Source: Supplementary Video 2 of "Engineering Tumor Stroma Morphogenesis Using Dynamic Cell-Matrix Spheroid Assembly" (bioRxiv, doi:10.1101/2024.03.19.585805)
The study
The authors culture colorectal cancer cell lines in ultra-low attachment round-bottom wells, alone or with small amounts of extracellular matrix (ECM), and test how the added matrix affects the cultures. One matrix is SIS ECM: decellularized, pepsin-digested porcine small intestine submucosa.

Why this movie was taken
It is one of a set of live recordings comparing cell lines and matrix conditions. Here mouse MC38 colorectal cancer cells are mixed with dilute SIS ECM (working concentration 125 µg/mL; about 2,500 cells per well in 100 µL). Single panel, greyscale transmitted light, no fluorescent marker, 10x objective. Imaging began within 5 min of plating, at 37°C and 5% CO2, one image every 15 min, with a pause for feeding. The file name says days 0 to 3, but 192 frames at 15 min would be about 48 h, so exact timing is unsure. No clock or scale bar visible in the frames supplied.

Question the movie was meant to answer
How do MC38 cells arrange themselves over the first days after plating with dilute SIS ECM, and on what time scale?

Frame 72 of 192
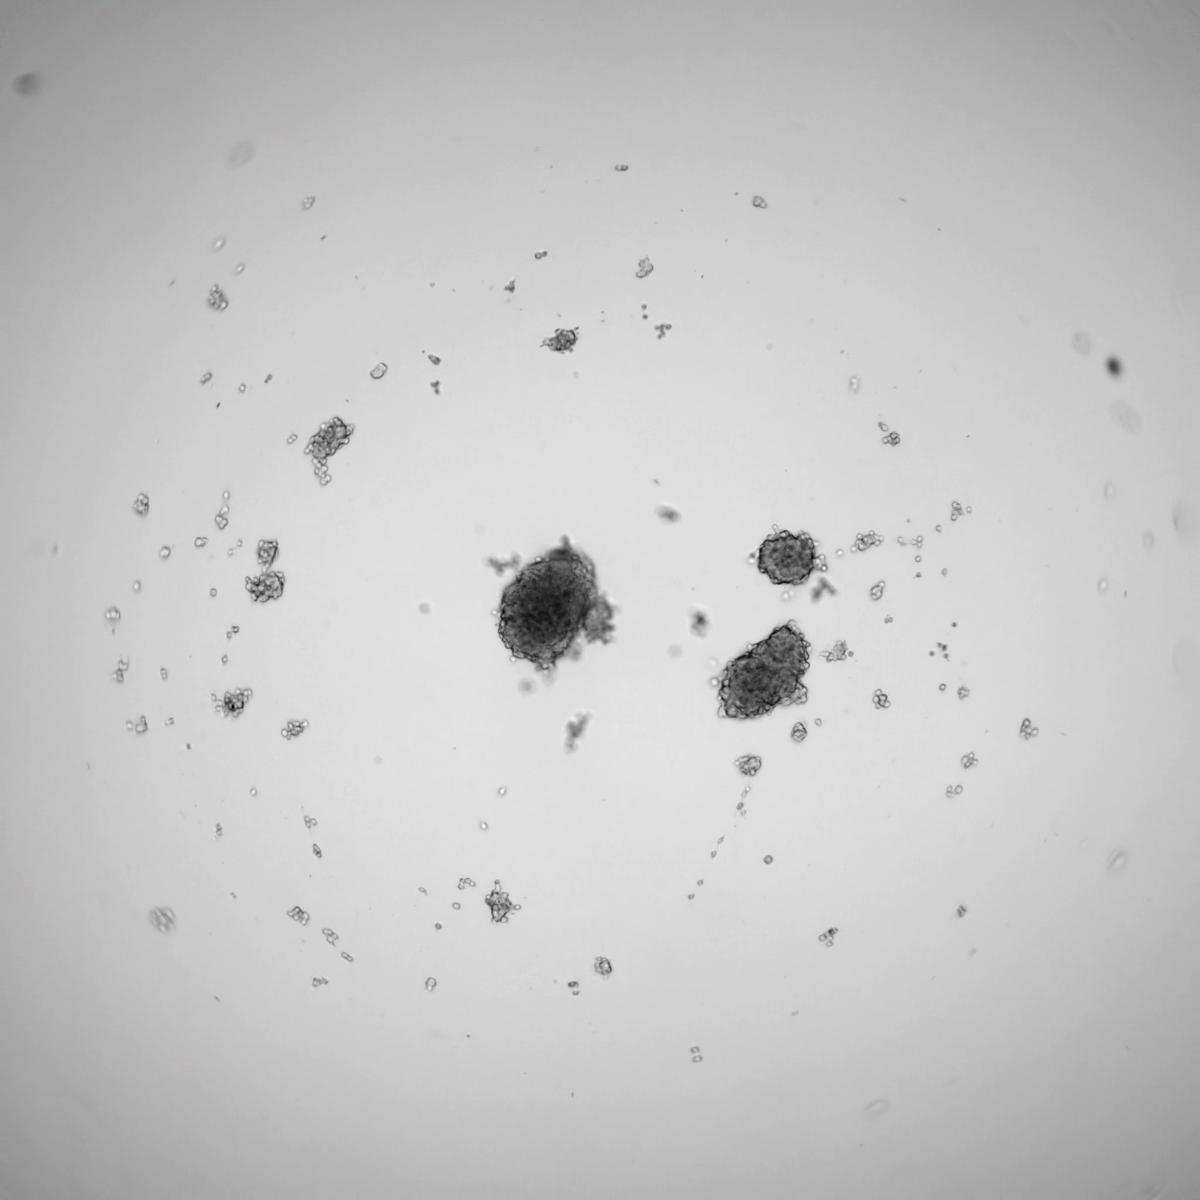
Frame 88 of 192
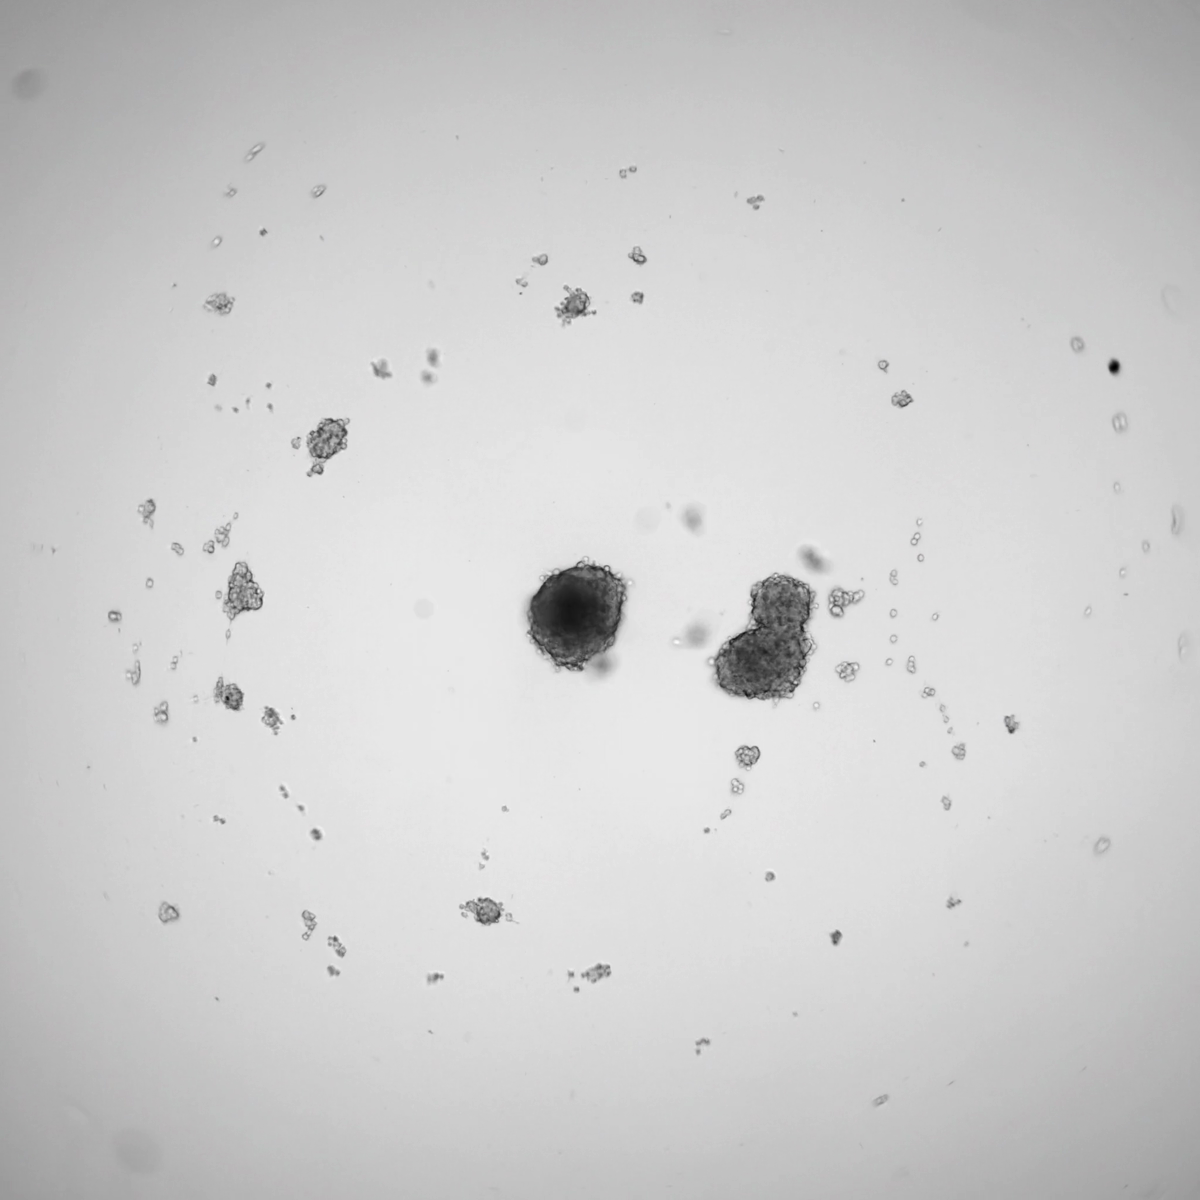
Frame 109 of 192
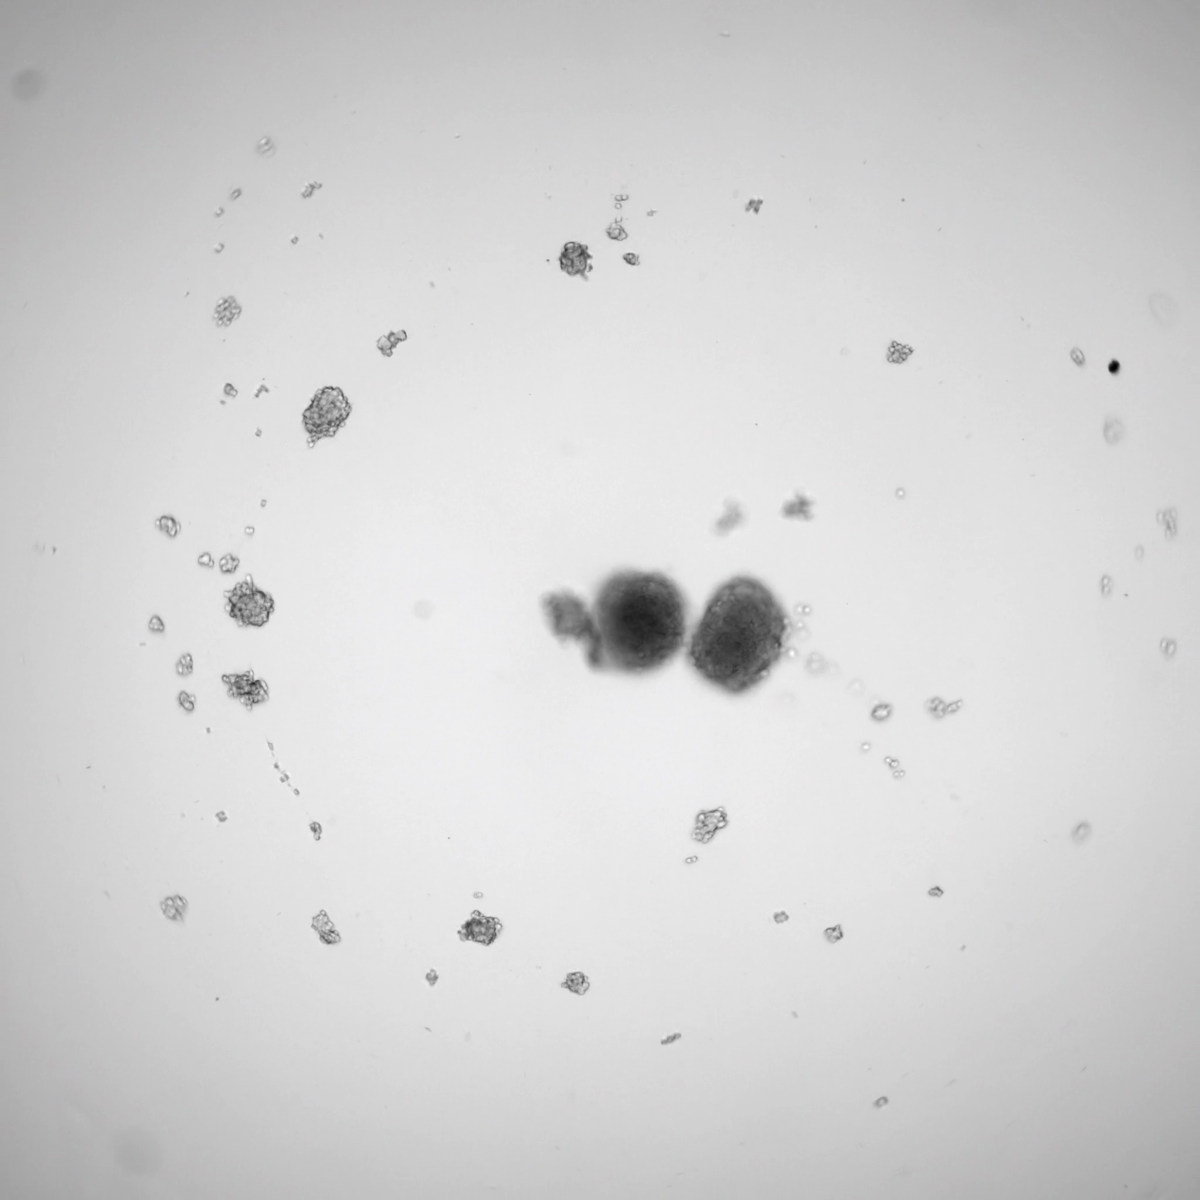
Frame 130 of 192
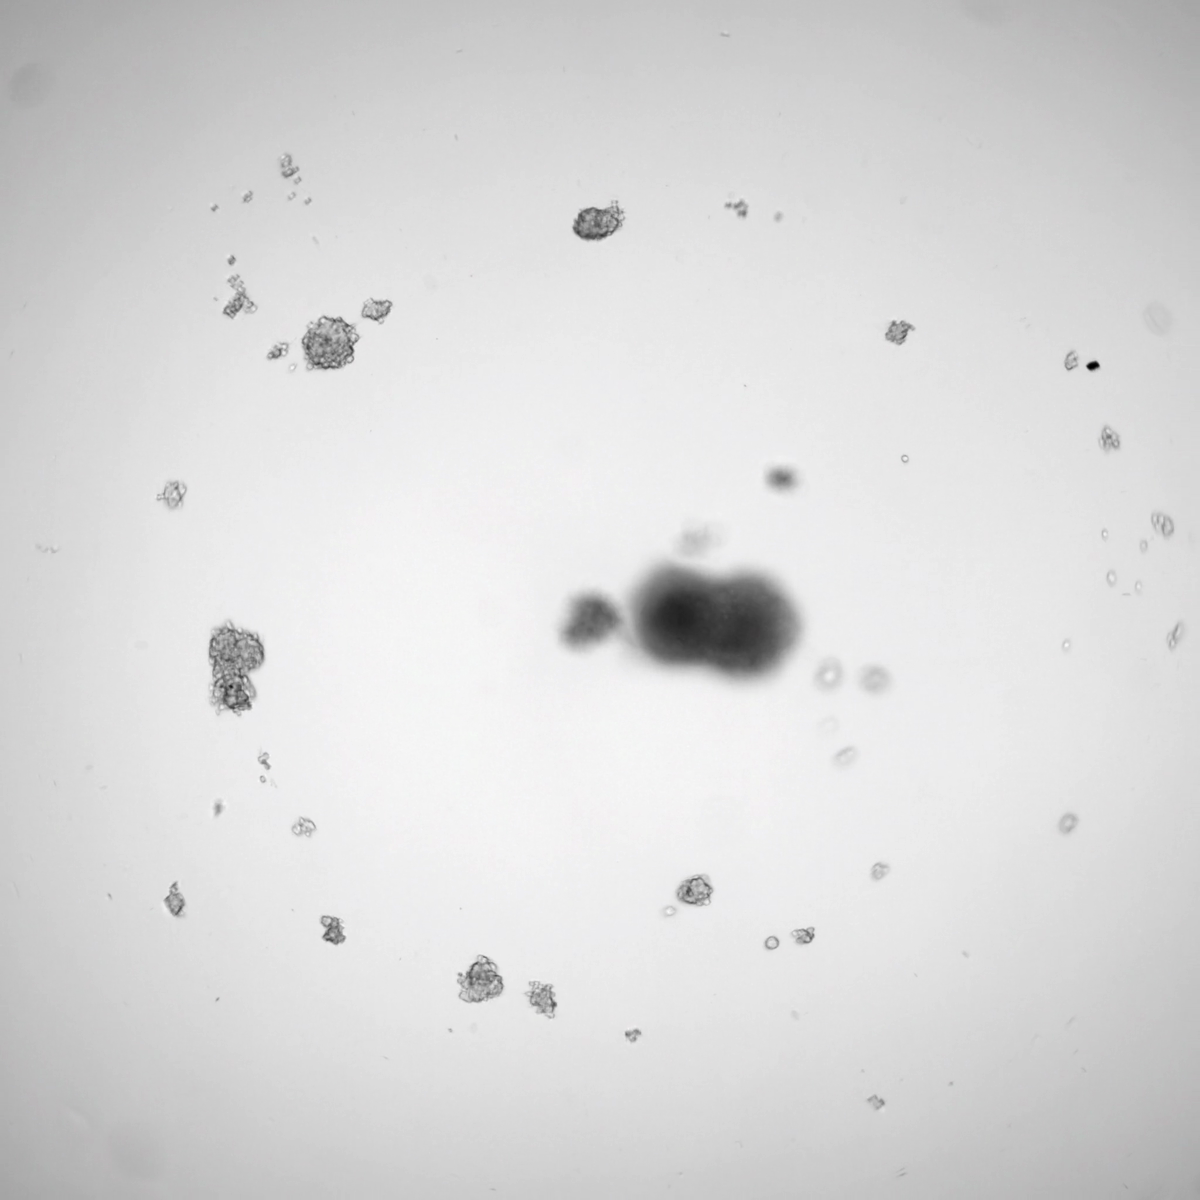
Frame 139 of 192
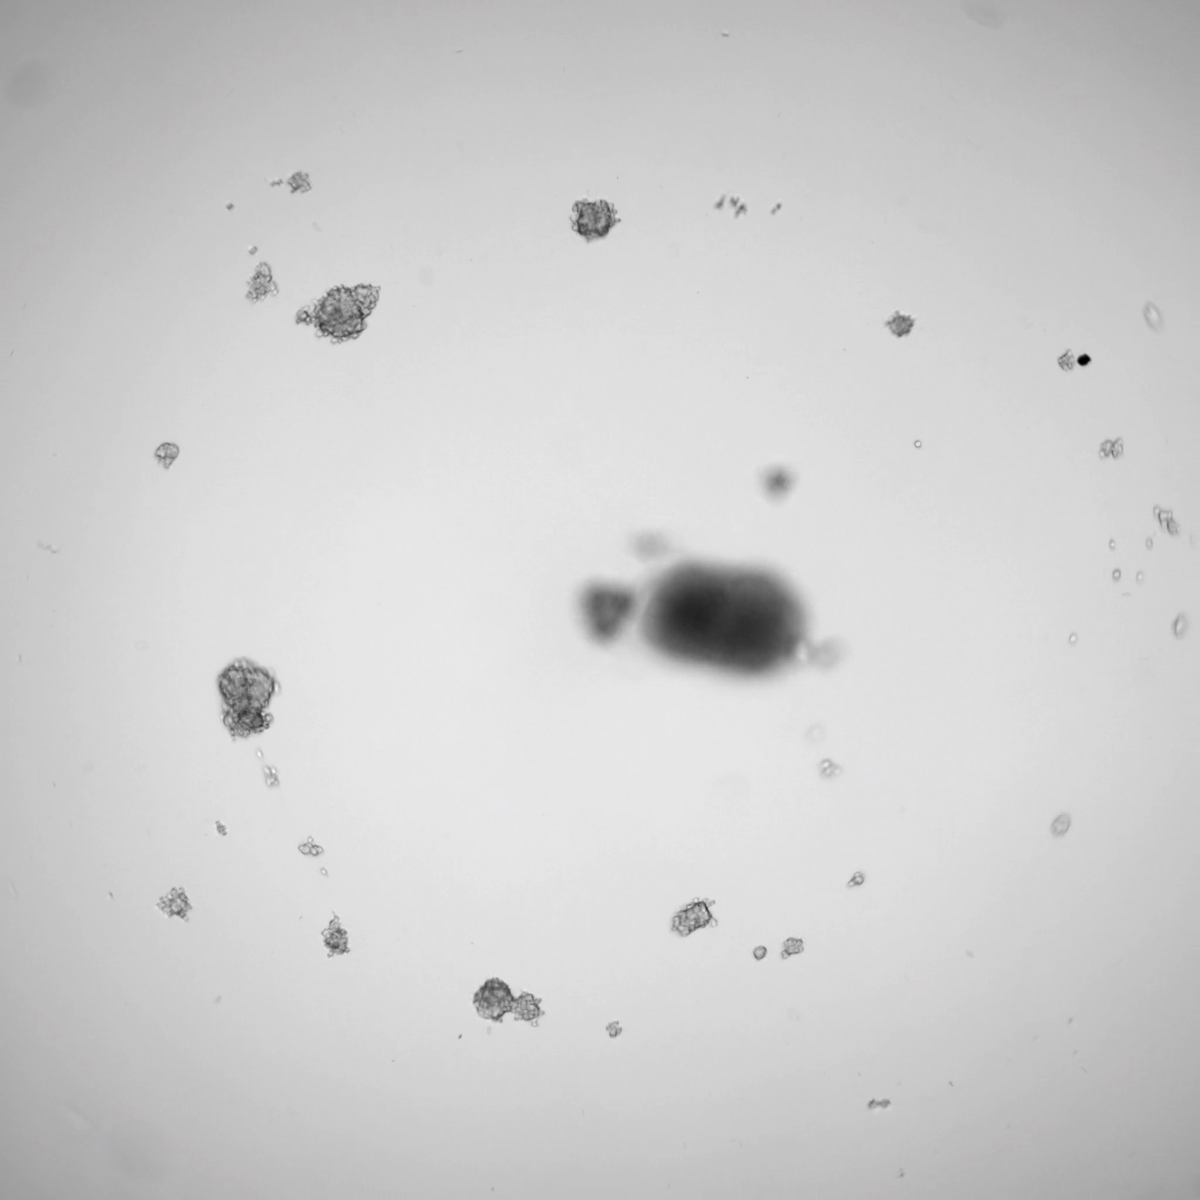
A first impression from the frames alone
Satellites converge on a common ring: staggered outward runs, then sideways travel along the ring. Seen: the upper satellite leaves its place at about frame 72-77, the one below the fused pair at about 93-99, and the upper-left and lowest ones mainly after about 104-115. Each moves outward. Several then travel mainly around the slope: the upper pair converge, the left body moves down its side, and the lower-right one turns away from the lowest. Meanwhile the wall particle and some right-hand clumps move inward. By the end most large satellites lie at roughly similar distances from the point where the cells first settled. The summary dates the outward motion from frame 109, but it starts earlier and is not synchronous. Inference: staggered starts fit poorly with one steady flow, plate shift or magnification change. They fit local release of a tensioned matrix with an opening hole, whose rim then acts as a track. A circulating flow or a change in well curvature could also collect objects on a ring.

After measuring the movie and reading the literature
Tumour clumps move outward around a growing gap
In one well of MC38 cells with a little intestinal matrix, 11 of 13 tracked clumps ended further from the centre than they began, starting at different times, while clumps on the right drifted inward; the cause was not tested.

No test of cause could be run: these are unlabelled movies of one well per condition, without beads, inhibitors or cell-free wells. Fig. 2 of the source and the rest of its text also remained unopened when calls ran out.

What is seen. Cells in a round-bottom, non-adhesive well should gather at the lowest point, and the paper says SIS clusters move towards the centre. Here 11 of 13 examined tracks end further out than they began, five by 118-169 px; one of the 11 is probably a merger of two others. Starts range from frame 46 to 175, so the motion is not synchronous. Several clumps then travel sideways. Outer clumps drift inward, including all five right-hand tracks, which end at 526-626 px. The five largest satellites finish at 381-455 px, but only 6 of the 11 followed to the end lie within 421-455. This is therefore a loose, incomplete ring, and a rim acting as a track is not supported. After frame 160 outward creep is broadly shared between 350 and 500 px, which speaks against purely local release.

A fixed corner speck rules out stage drift. Focus drifts, but large focus jumps in other movies moved blobs by a median of about 2 px, far less than these runs.

Other movies. The pattern is clear in 1 of 5: CT26 with SIS, where a gap opens from about frame 26 and edge clumps move out, though few edge tracks exist and its outer clumps return inward late. It is weak in HT-29 with SIS and MC38 with collagen, reversed in MC38 with Matrigel, and untestable in cells alone.

What is inferred. Pulling between clumps through cell-organised matrix fits uphill, unsynchronised, sector-dependent motion. Clumps head for neighbours more than same-radius controls in all three SIS movies (0.28 vs 0.12 here), but not in collagen (0.02 vs 0.07); samples overlap and no interval was computed. Raw neighbour bias was also high for debris in cells alone (0.40, n=66), a warning about the statistic. Attraction by chemotaxis, as modelled in PMC4607978, and plate-motion flow, a caveat in the Methods, remain open.

The paper proposes a linking mesh and prints off-centre satellites. What is left as new is descriptive: net outward, unsynchronised motion around a clearing, in two mouse-line SIS wells.

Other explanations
1. Mutual attraction without matrix force (chemotaxis, crawling on the wall, merging): about 20%. For: neighbour bias; satellites enlarge as they move (1030>3196 and 958>3584 px2). Against: outward creep when few neighbours remain.
2. Plate motion or thermal flow: about 15%. For: Methods suspect plate movement; the late creep is shared. Against: unsynchronised starts, opposite directions at one radius, inward motion in Matrigel. No bead or cell-free well.
3. Optical or stage drift: under 3% for the 118-169 px runs (fixed speck); focus drift does contribute to the sharp-ring, blurred-centre look.
4. Well shape collecting passive objects, or other: about 7%. The first raft and the Matrigel satellites gather centrally.

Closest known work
Nearest opened: the source preprint (also PMC11188064, opened by DOI): same movie and a proposed linking mesh, but motion described as towards the centre. 
PMC4607978 (passages opened): tumour clusters in basement-membrane gel move toward each other and coalesce, modelled as chemotaxis. Same: attraction at a distance. Differs: thick gel, no clearing, no outward motion. 
What is left as new is descriptive: net outward, unsynchronised motion with a central gap at a sub-gelling matrix dose, clear in 2 wells (MC38 and CT26 with SIS). 
Abstracts only: PMC4773852 (spheroids orient collagen remotely, needs contractility), PMC5635002 (traction remodels collagen), PMC7181791 (collagen tissue on a ramp), PMC13469578 (holes in monolayers).

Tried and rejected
Area-weighted radius of all objects: contaminated by edge vignetting blobs. Largest empty circle here (about 105>228 px): supportive only, as the search avoids the central body rather than excluding it; in HT-29 it is non-monotonic. Raw neighbour cosine (0.36): overstated, so a same-radius null was added. Matrigel neighbour test (-0.53 vs -0.59, n=23): uninformative. Central-body blur from about frame 104 as proof of a fall: rejected because focus changes at 105 and the sign of blur is ambiguous. First segmentation: too slow. Two searches on dewetting gave no close hit. Hours not assigned to frames.

